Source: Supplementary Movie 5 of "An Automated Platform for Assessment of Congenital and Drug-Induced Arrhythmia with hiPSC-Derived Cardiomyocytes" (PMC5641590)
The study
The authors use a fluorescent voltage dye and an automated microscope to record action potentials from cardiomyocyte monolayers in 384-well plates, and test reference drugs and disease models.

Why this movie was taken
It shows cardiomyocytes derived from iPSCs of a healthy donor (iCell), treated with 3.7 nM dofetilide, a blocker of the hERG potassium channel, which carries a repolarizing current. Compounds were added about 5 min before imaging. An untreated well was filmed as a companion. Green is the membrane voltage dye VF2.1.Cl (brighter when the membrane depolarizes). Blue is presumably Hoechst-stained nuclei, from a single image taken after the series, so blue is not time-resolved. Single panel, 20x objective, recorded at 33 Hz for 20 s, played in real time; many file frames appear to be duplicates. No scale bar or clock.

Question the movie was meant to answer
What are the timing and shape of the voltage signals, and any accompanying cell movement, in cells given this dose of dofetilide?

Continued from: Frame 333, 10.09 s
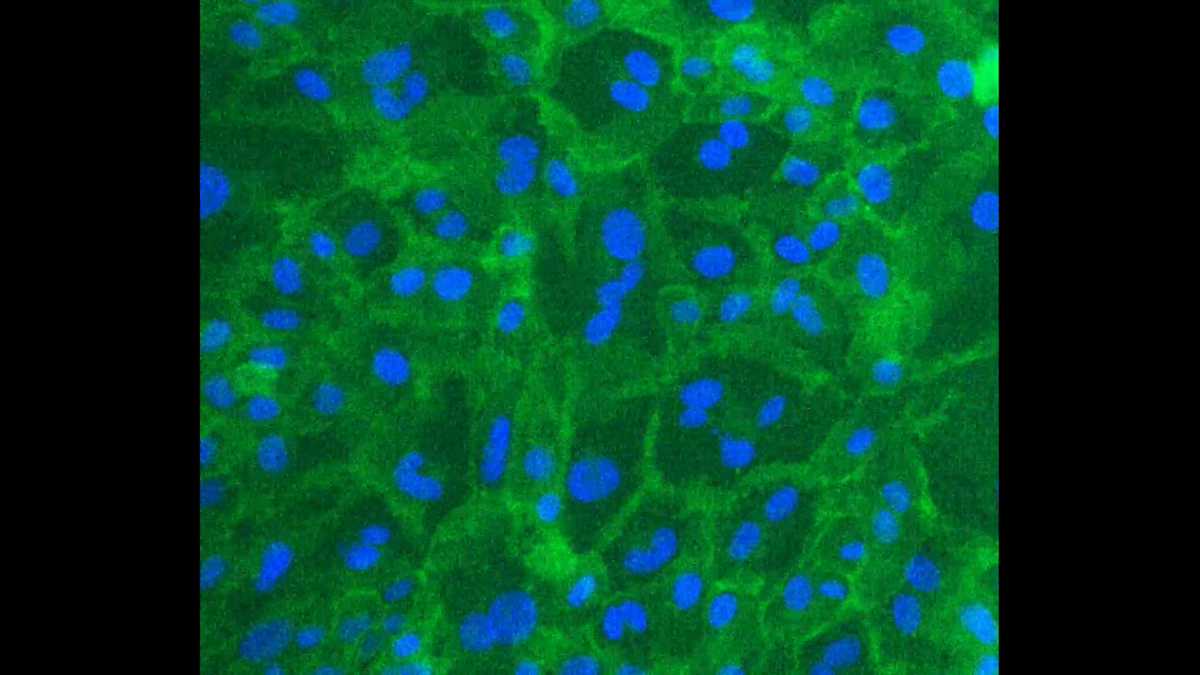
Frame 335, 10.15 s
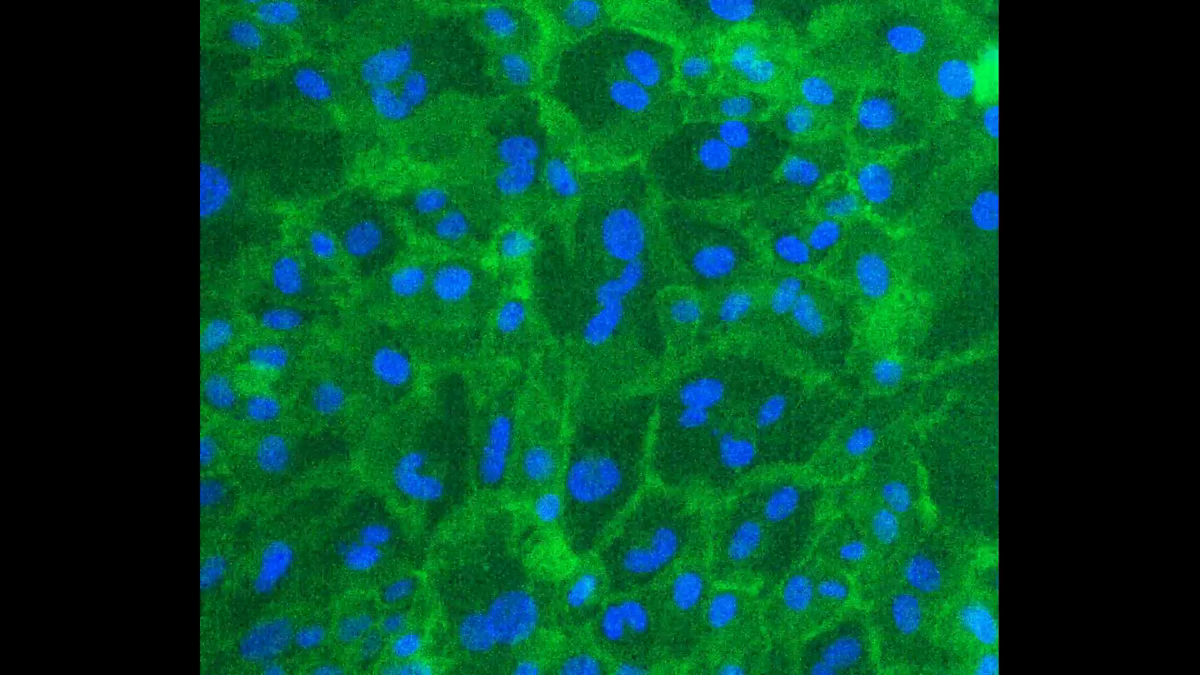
The sheet depolarizes again before it has finished repolarizing: this is a large early afterdepolarization. VF2.1.Cl jumps between 10.09 and 10.15 s from about 30% to about 80% of the last upstroke's height, along borders, in dye-rich patches and across broad cells. The picture becomes grainier through video coding, but the static nuclei do not brighten to match and the rise is shared by every region.

The membrane started well above its diastolic level and peaks below a full upstroke, so this is a rebound within the action potential that began near 5.08 s. Because repolarization had gone further than in the small hump before it, more L-type calcium channels, and perhaps some sodium channels, had probably recovered and could reopen. That would explain why this rebound is larger and faster. Dofetilide's partial hERG block would make such reversals possible.

Borders have barely moved at this moment, so any contraction has yet to show.

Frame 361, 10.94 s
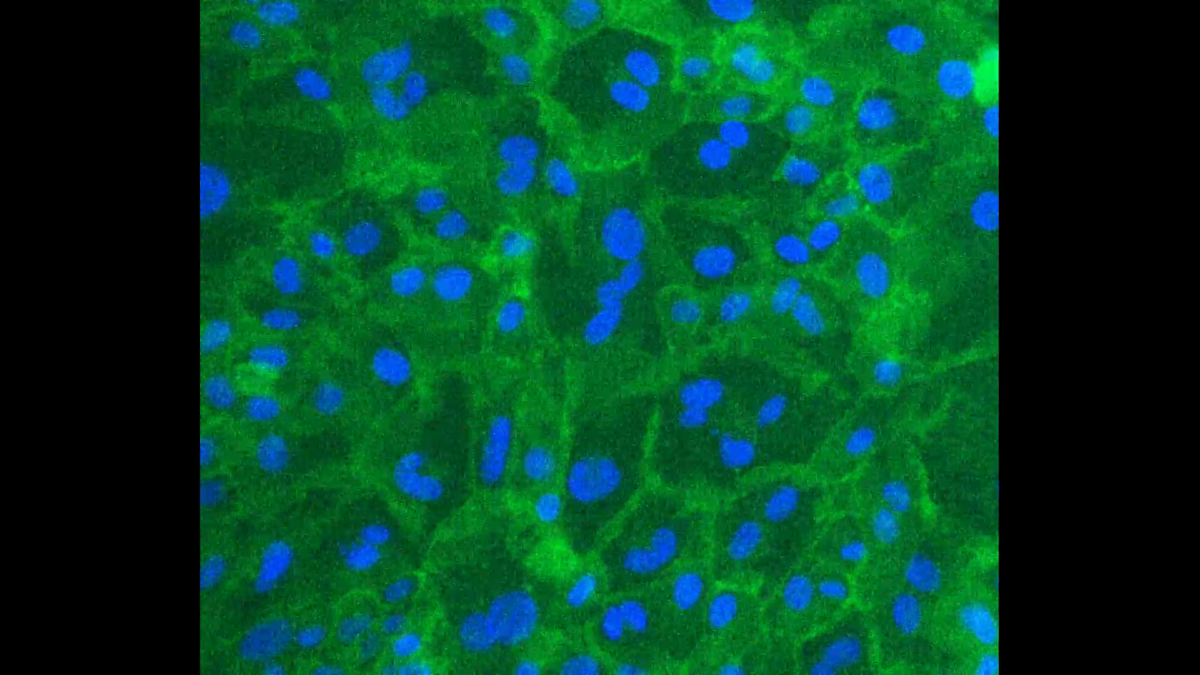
The sheet falls back from its large early afterdepolarization, makes another smaller one, and then resumes repolarizing. VF2.1.Cl drops from about 80% of the upstroke's height to 40% by 10.58 s, rises to 54% near 10.70 s, and falls to about 35% by 10.94 s. All regions follow together and the static nuclei do not change, so these are real, shared voltage swings.

The second rebound starts from a higher voltage than the first and is much weaker, which fits fewer calcium channels having recovered. Each failed attempt prolongs an action potential that has already lasted almost 6 s under dofetilide.

Borders shift only slightly after the large rebound, at most by a few percent of a nuclear diameter near 10.27 s, and not measurably after the small one. A depolarization about half the size of an upstroke thus triggers far less contraction than the upstroke did. Probably calcium entry, or the calcium store's readiness to release, was too low.

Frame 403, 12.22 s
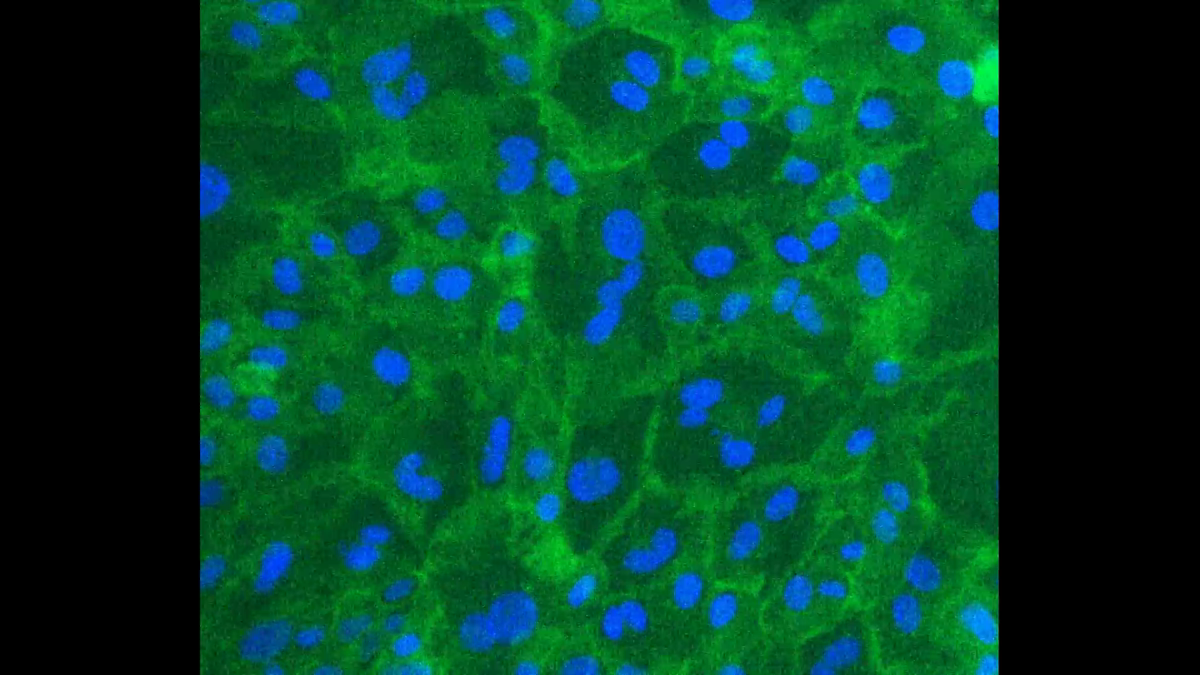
The sheet finally completes repolarization and rests in diastole for a little under a second. VF2.1.Cl falls without further reversal to its lowest level by about 11.4 s, stays flat until about 11.9 s, and then creeps upward until 12.22 s. The floor matches the earlier diastolic level once slight bleaching is allowed for.

Timed from the upstroke near 5.08 s to 90% repolarization near 11.2 s, this action potential lasted about 6.1 s, ten times the 0.61 s of the untreated well. The potassium current spared by dofetilide is therefore enough to end the beat, but only after seconds on the plateau and at least three early afterdepolarizations.

The late climb is probably diastolic depolarization carrying the pacemaking cells toward threshold. It resembles the climb before the previous upstroke and before each beat in untreated cells, so spontaneous automaticity survives. Borders hold position, consistent with relaxed cells, and the smooth climb shows no delayed afterdepolarization.

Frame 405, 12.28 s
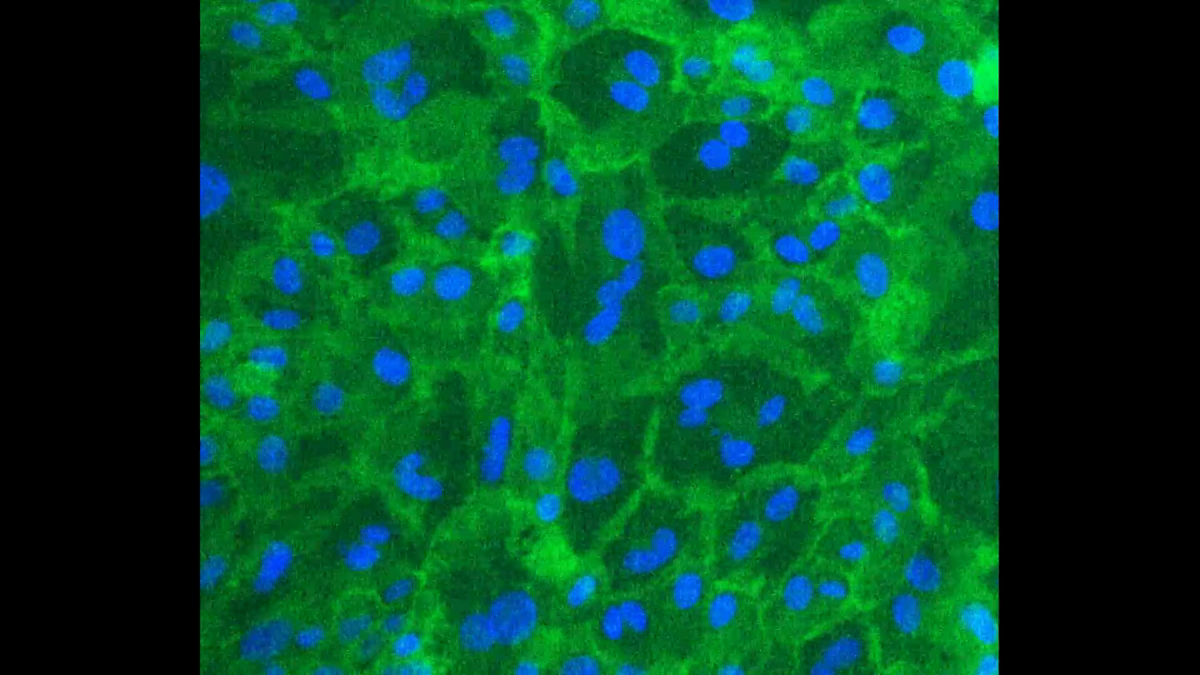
The sheet fires a full action potential from diastole, the first new beat since the one near 5.08 s. VF2.1.Cl jumps between 12.22 and 12.28 s from about 15% to 96% of a full upstroke's height, along borders, in dye-rich patches and across broad cells. The static nuclei do not brighten to match, which favours a real voltage rise over sharper video coding. No clear front or site of origin can be resolved.

The beat rises out of a slow diastolic climb and reaches almost the height of the previous upstroke. This sets it apart from the early afterdepolarizations near 10.15 and 10.7 s, which began before repolarization was complete and peaked lower.

The cycle between the two full beats is about 7.2 s, against 1.6 s in the untreated well. Most of that slowing comes from the six-second action potential, since diastole itself lasted less than a second. Borders hold position for now, as contraction lags the upstroke.

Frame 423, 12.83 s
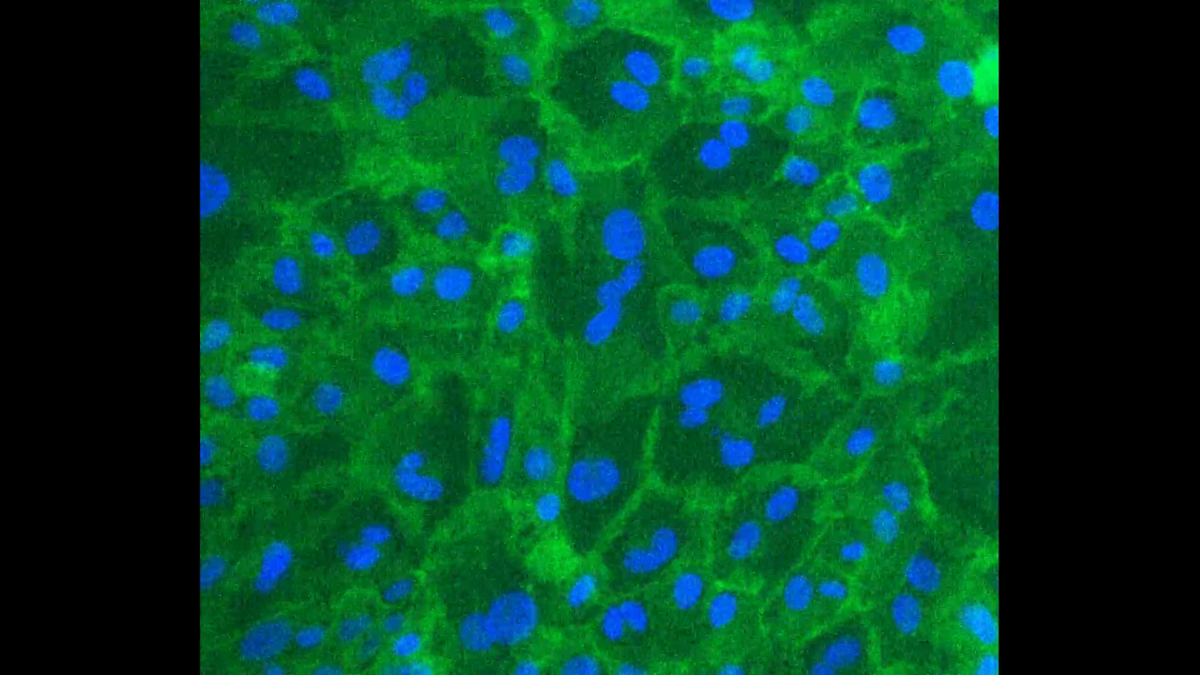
The sheet falls from the peak of its new action potential onto another plateau, and contracts as it does so. VF2.1.Cl peaks near 12.34 s and sinks to about 56% of the upstroke's height by 12.83 s, where the decline is flattening. The membranes are therefore still strongly depolarized. This early time course almost repeats the beat at 5.08 s, so the probable sequence of sodium and calcium channel inactivation is reproducible, with hERG block delaying the rest.

Shortening is clear. Borders near the thick, dye-rich patches shift most around 12.5 s, by up to about a fifth of a nuclear diameter, and return more than halfway by 12.65 s. The size and timing match the previous full beat, so calcium release has apparently recovered during the intervening diastole.

By 12.83 s the cells are nearly relaxed while voltage remains on the plateau, so contraction is already ending without repolarization. No second rise interrupts the decline so far.

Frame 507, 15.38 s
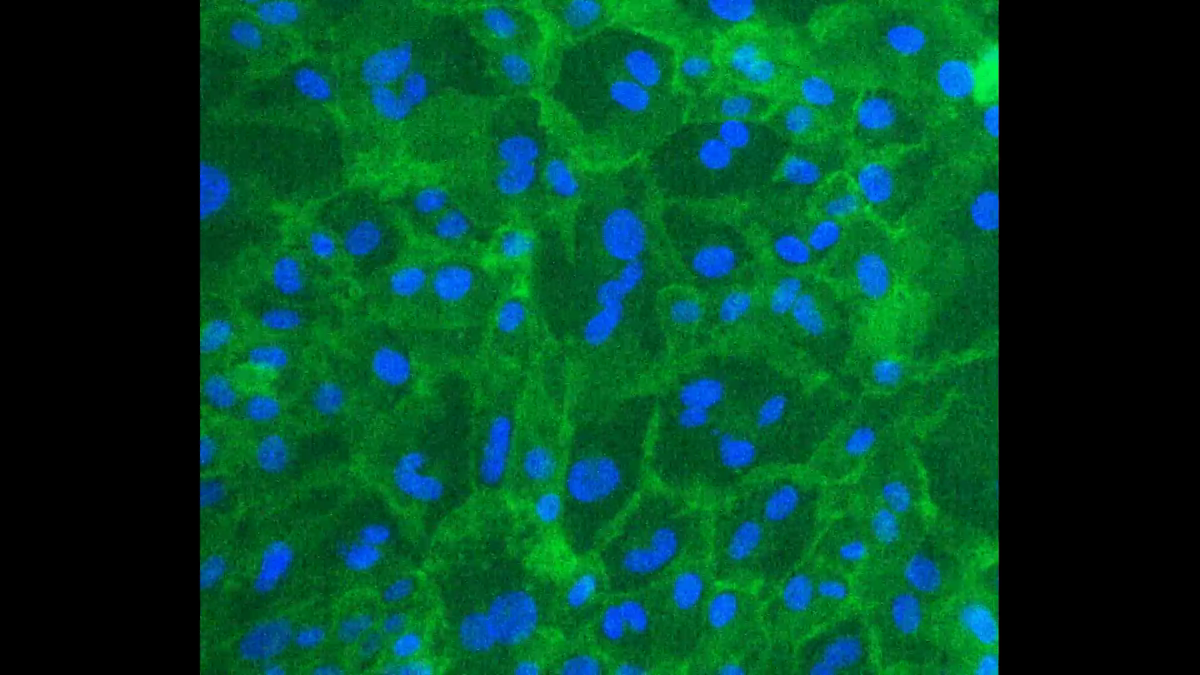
The sheet holds a depolarized plateau throughout this interval. VF2.1.Cl sags only from about 56% to 47% of the upstroke's height between 12.83 and 15.38 s, with no hump or sharp rise anywhere in the field. It remains far above the diastolic level seen before this beat. By the end, 3.1 s have passed since the upstroke, during which the untreated well would have completed almost two full cycles.

The plateau closely repeats the one after 5.5 s in level and slope. Inward and outward currents must therefore settle near the same balance in each beat, probably a small persistent calcium or sodium current against the reduced potassium current that dofetilide leaves. No new beat can easily start here, because sodium channels should stay largely inactivated at such a depolarized voltage.

The residual displacement of some borders fades slowly and the cells otherwise stay relaxed, so sustained depolarization does not sustain contraction.

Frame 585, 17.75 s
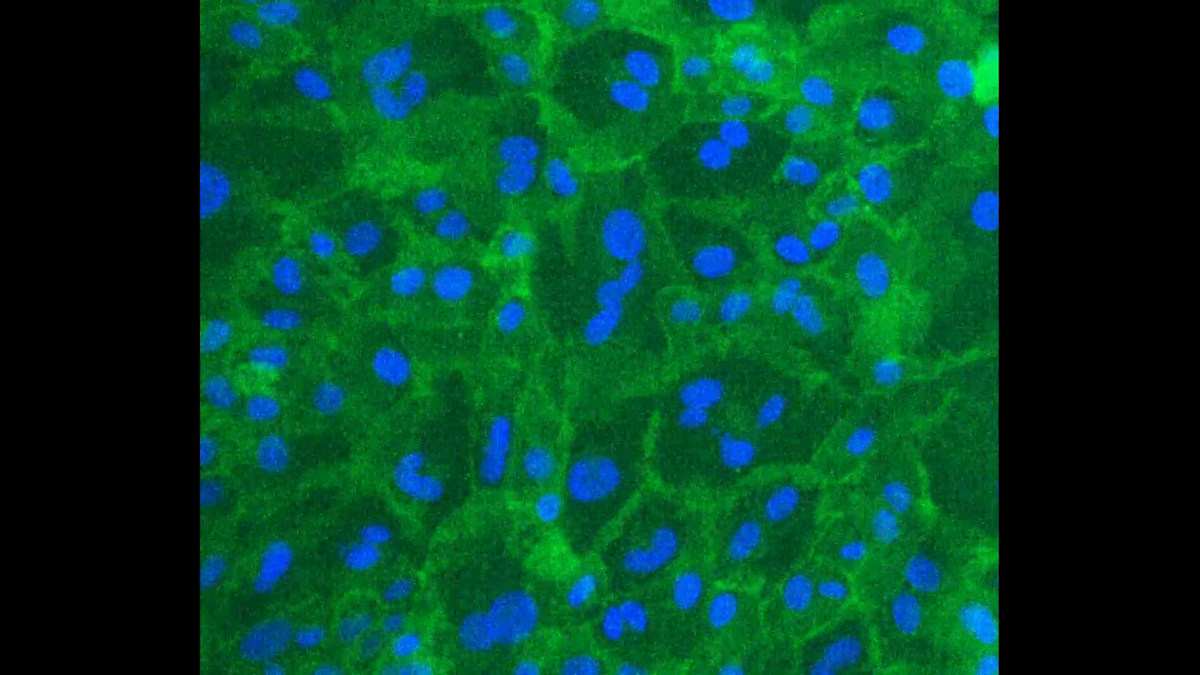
The sheet leaves its plateau, rebounds once, and then repolarizes almost completely, only to begin depolarizing again in the last view. VF2.1.Cl holds near 46% of the upstroke's height until about 16.6 s and dips to 40% near 16.9 s. It then rises to 58% near 17.08 s in an early afterdepolarization and falls steadily to about 8% by 17.69 s. All regions share this sequence.

From the upstroke near 12.25 s to 90% repolarization takes about 5.4 s, again roughly nine times the untreated 0.61 s. The prolongation is therefore not peculiar to one beat. Once the rebound fails, the potassium current spared by dofetilide brings the membrane close to diastole.

Borders do not visibly move with the rebound. At 17.75 s VF2.1.Cl is already rising, more on one side of the field than on the opposite side. A new depolarization is probably entering from that side, almost at once and without the usual diastolic rest.

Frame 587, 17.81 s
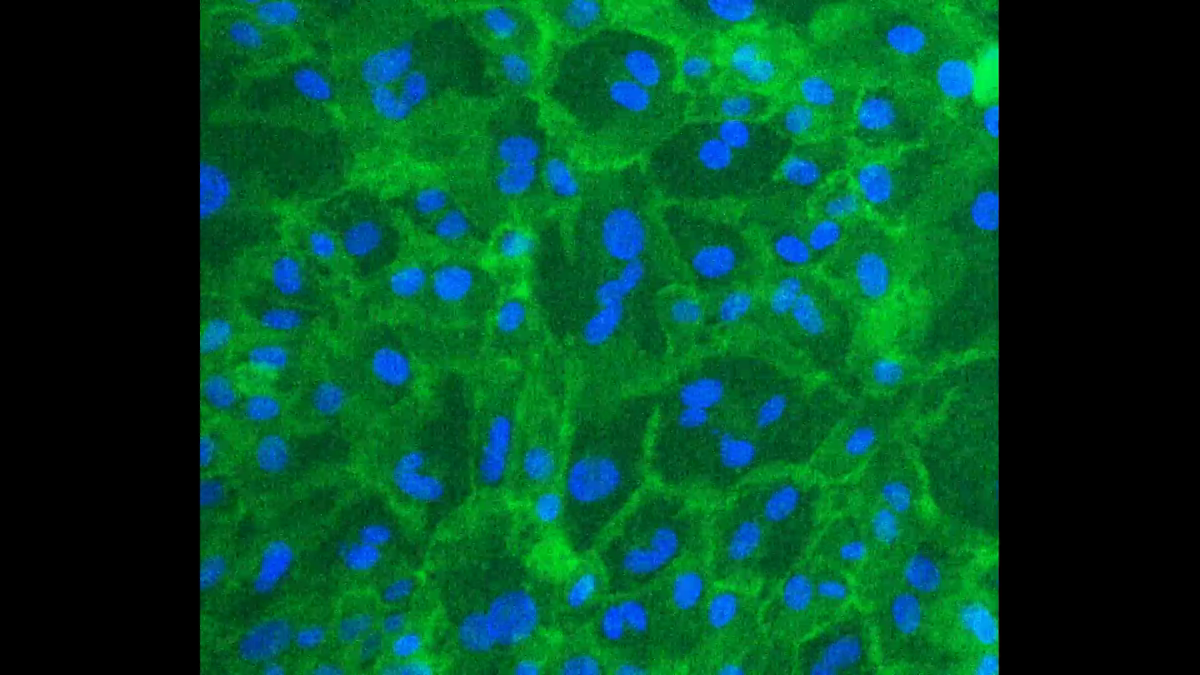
The sheet completes a nearly full-sized upstroke, with membranes across the field depolarized together by the end of these 60 ms. VF2.1.Cl climbs from about 24% to 97% of a full upstroke's height along borders, in thick patches and across broad cells, and the static nuclei do not brighten to match. One side of the field was ahead at 17.75 s and the rest catches up here, which suggests a fast front crossing the sheet through gap junctions. The front itself is only just resolved.

The take-off came within about 0.1 s of the previous repolarization, from a membrane only slightly above diastole. It could be triggered activity arising late in repolarization, or an early paced beat arriving from outside the field. Its height and speed suggest that most sodium or calcium channels had recovered.

The nearly full upstrokes now fall near 5.08, 12.25 and 17.78 s, about 7.2 and 5.5 s apart, compared with a steady 1.6 s in the untreated well. Borders have only begun to move.

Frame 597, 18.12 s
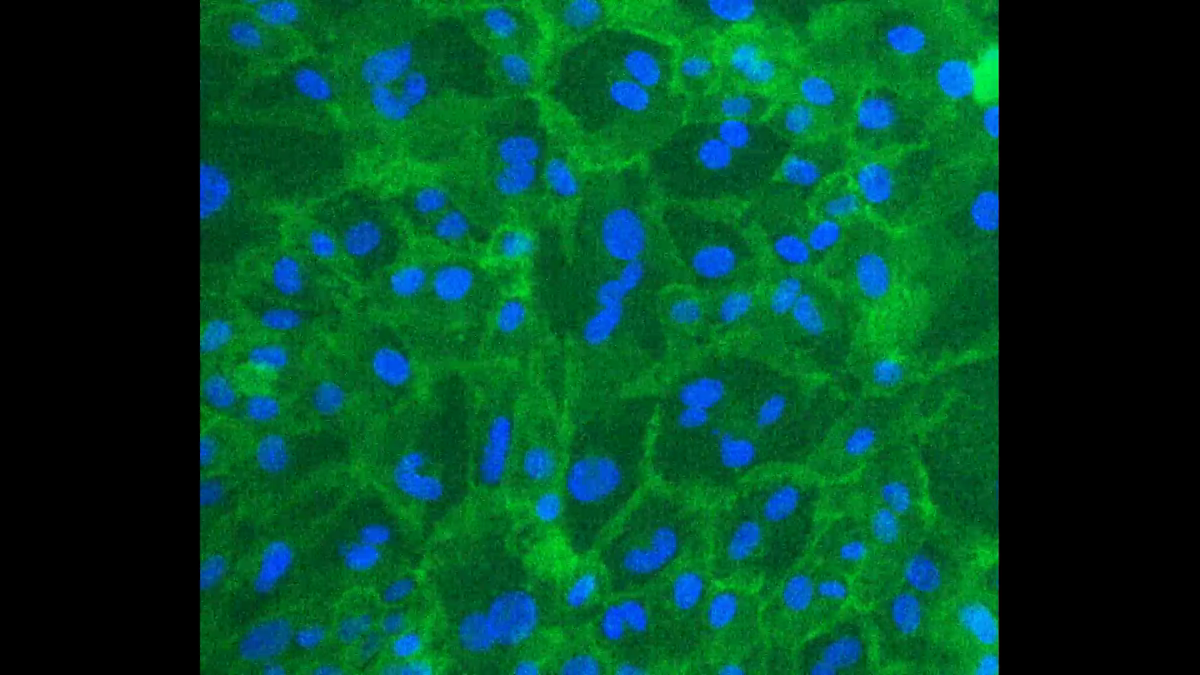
The sheet falls quickly from the peak of its latest action potential toward a plateau, and contracts more weakly than before. VF2.1.Cl drops from about 97% to 54% of a full upstroke's height by 18.12 s. The two earlier beats were still near 70% this long after their upstrokes. The faster early fall fits a beat that began with almost no diastole, so that calcium channels had probably recovered only in part and sustain less inward current.

Borders shift most near 17.93 s, by at most about an eighth to a seventh of a nuclear diameter against a fifth in the earlier beats, and are about half relaxed by 18.12 s. Calcium stores probably had too little time to become releasable again. The crisper borders and altered texture at 18.12 s fit this contraction and relaxation.

The membrane is still far above diastole, so dofetilide's main effect on late repolarization has yet to show. No second rise is seen in this interval.

